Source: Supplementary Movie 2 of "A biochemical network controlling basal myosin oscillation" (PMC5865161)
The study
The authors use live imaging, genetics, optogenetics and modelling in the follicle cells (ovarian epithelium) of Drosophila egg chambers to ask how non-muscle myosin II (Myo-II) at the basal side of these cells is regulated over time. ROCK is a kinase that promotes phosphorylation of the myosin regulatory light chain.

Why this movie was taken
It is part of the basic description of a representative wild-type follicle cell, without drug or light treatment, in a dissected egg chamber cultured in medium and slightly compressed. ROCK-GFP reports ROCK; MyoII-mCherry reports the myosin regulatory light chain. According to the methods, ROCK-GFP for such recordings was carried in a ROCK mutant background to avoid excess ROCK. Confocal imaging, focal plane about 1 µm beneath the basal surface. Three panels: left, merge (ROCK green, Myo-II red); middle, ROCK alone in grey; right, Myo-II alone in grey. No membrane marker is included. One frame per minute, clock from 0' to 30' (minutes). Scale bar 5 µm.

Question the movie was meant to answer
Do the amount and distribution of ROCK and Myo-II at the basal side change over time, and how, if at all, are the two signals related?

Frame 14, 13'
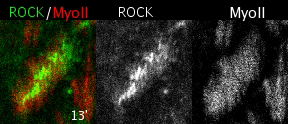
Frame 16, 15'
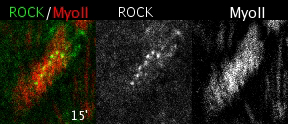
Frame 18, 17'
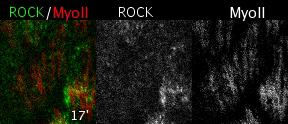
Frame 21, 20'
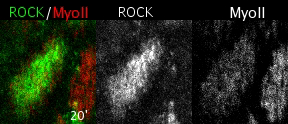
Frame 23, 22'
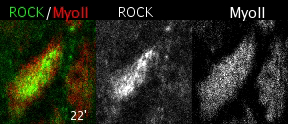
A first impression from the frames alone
ROCK narrows to a beaded line running across the bundles, possibly at the middle of each bundle. Seen: in pulses two to four, ROCK starts as a broad domain and then narrows to an oblique row along the cell's long axis (13-15', 22-24', 30'), ending as separate puncta at 15' and beads at 23-24'. Myo-II stays much broader, and its streaks cross that row. In a slanted cell with parallel bundles, the midpoints of the bundles would form just such an oblique line. Inferred: contracting bundles may carry ROCK toward their centres, or ROCK may leave the bundle ends first and persist mid-bundle. The first pulse ended in a less linear set of clusters (7'), so the pattern is not identical each time.

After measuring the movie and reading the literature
A myosin activator shrinks to a central line
In two of four pulses of one fly egg-chamber cell, the myosin-activating kinase ROCK narrows to a beaded line near the cell's long axis as it fades, while the myosin area also shrinks but stays broader; what causes this is untested.

Untested first: nothing here shows why ROCK ends as a line. No movie combines ROCK with membrane, actin or phosphatase, none blocks contraction with ROCK visible, and one frame a minute is slow against ROCK's 15 s recovery.

What is seen: in two of four pulses of one cell, ROCK narrowed from 2.7 to 1.1 µm (12-15') and from 3.7 to 1.4 µm (20-24'). A dimmed copy of the peak frame with real noise stayed wide, so this is not fading under a threshold. The beads stand well above background. The fourth pulse is a narrow row that does not narrow further before the movie stops; the first is irregular. The first reader's three pulses become two.

Myosin's own domain shrinks by about 40% in the same minutes. Does ROCK shrink more? In pulse 3 yes, under all projection axes and both heights tested. In pulse 2 it does at half height for four of five axes, and hardly at all lower down. A second test, ROCK at the rim against the core of the moving myosin area, went against it in pulse 2 (0.16 rising to 0.35) and gave a dip then rebound in pulse 3. I therefore lower my earlier claim of border-first shut-off. Inward sweeping as main cause is also weak: the midline loses signal and most of the total disappears.

Bundle midpoints are undecided. The row matches the midpoint line at 14-15' and 30', and the long axis at 12-13', 21-24' and 29'; distances do not separate them.

Repeats: none of three other ROCK movies shows it fully. The ROCK/Rho1 movie ends a pulse in a beaded streak, off-centre and grown from one border; the others do not form a recurring row.

The source paper places ROCK medially, describes inward movement and models a wave that dies at the centre. Its Fig. 1a shows ROCK inside a broader myosin area. Figs. 1-7 and Supplementary Figs. 3, 6 and 7 were viewed; none measures a line. The nearest other paper opened, PMC5399299, also puts ROCK mid-cortex. What remains new is modest: the linear, beaded end state in one elongated cell.

My commitment: a medial ROCK zone decaying inside a shrinking, elongated domain, about 50%; midpoint retention 15%; sweeping 15%; focus 12%. Fast imaging with membrane, actin and phosphatase markers, and ROCK in dominant-negative myosin cells, would decide.

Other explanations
1. Bundle-midpoint retention. Test needed (bundle marker with end points) cannot be run. The substitute, row against midpoint line of the Myo-II mask, is undecided: 14-15' (row 49-50 deg; midpoints 49-52 for 100-110 deg bundles; medial axis 57-58) and 30' (row 50-51; midpoint 50 at 110 deg; medial 57) fit midpoints; 12-13', 21-24' and 29' (row 54-66) fit the medial axis (53-59) better. RMS distances do not separate them (0.43-0.76 vs 0.52-0.92 µm; null 1.18-1.50). Fine ROCK and Myo-II textures are uncorrelated (r -0.07 to 0.09, within shifted nulls). Per-lane centroid 0.42-0.52 is uninformative for any row on the long axis. About 15%.
2. Contraction sweeps ROCK inward. For: the Myo-II domain narrows about 40% together with ROCK. Against: no midline gain and a total loss near 70-75%; the authors argue flows are diffusive, with ROCK levels or dynamics unaffected by dominant-negative myosin heavy chain, though no row was examined there. As main cause about 15%.
3. Focus or curvature leaves only a strip of ROCK in plane. Against: Myo-II in the same plane stays broader. Not excluded, as depths may differ; no z-stack. About 12%.
4. Clipping, dimming, noise, panel shift as sole cause: contradicted by checks. Remaining mixture or other: about 8%.

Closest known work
Nearest: PMC5865161 (source; opened). Same reporters and cells, medial ROCK, inward propagation, model peak that dies at the centre. What is left as new: in one cell, the end state is a beaded line along the long axis in two pulses, with measured width; not described there.
PMC5399299 (opened, passages): ROCK and Myo-II lie mainly mid-basal cortex, limited by E-cadherin and stress fibres; a wild-type ROCK/Myo-II movie exists, not viewed. No row in the passages read.
PMC11001887 (opened, passages): late basal pulses; no ROCK pattern in the passages returned.
PMC4759631 and PMC7263567 (abstracts only): phosphatase control of oscillation; integrins and basal networks.
Searches returned no mid-bundle ROCK row.

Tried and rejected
Results against or neutral to my reading: the rim/core ratio rose in pulse 2 and rebounded in pulse 3; the ROCK/Myo-II width ratio did not fall at 48 deg and changed little at 35% height in pulse 2; with axes refitted per frame it was near constant, about 0.52; second-moment width did not track narrowing (sd 1.24 to 1.31 µm, 12-15'); pulse 4 did not narrow and pulse 1 is uncertain. Earlier claim of 'edge-first extinction, 60%' is withdrawn to a weaker form. Per-lane midpoint test dropped as uninformative. ROCK streak direction (58-87 deg) fits neither bundles nor row consistently; fine-texture correlation was null and lacked a positive control. A check was a script error.

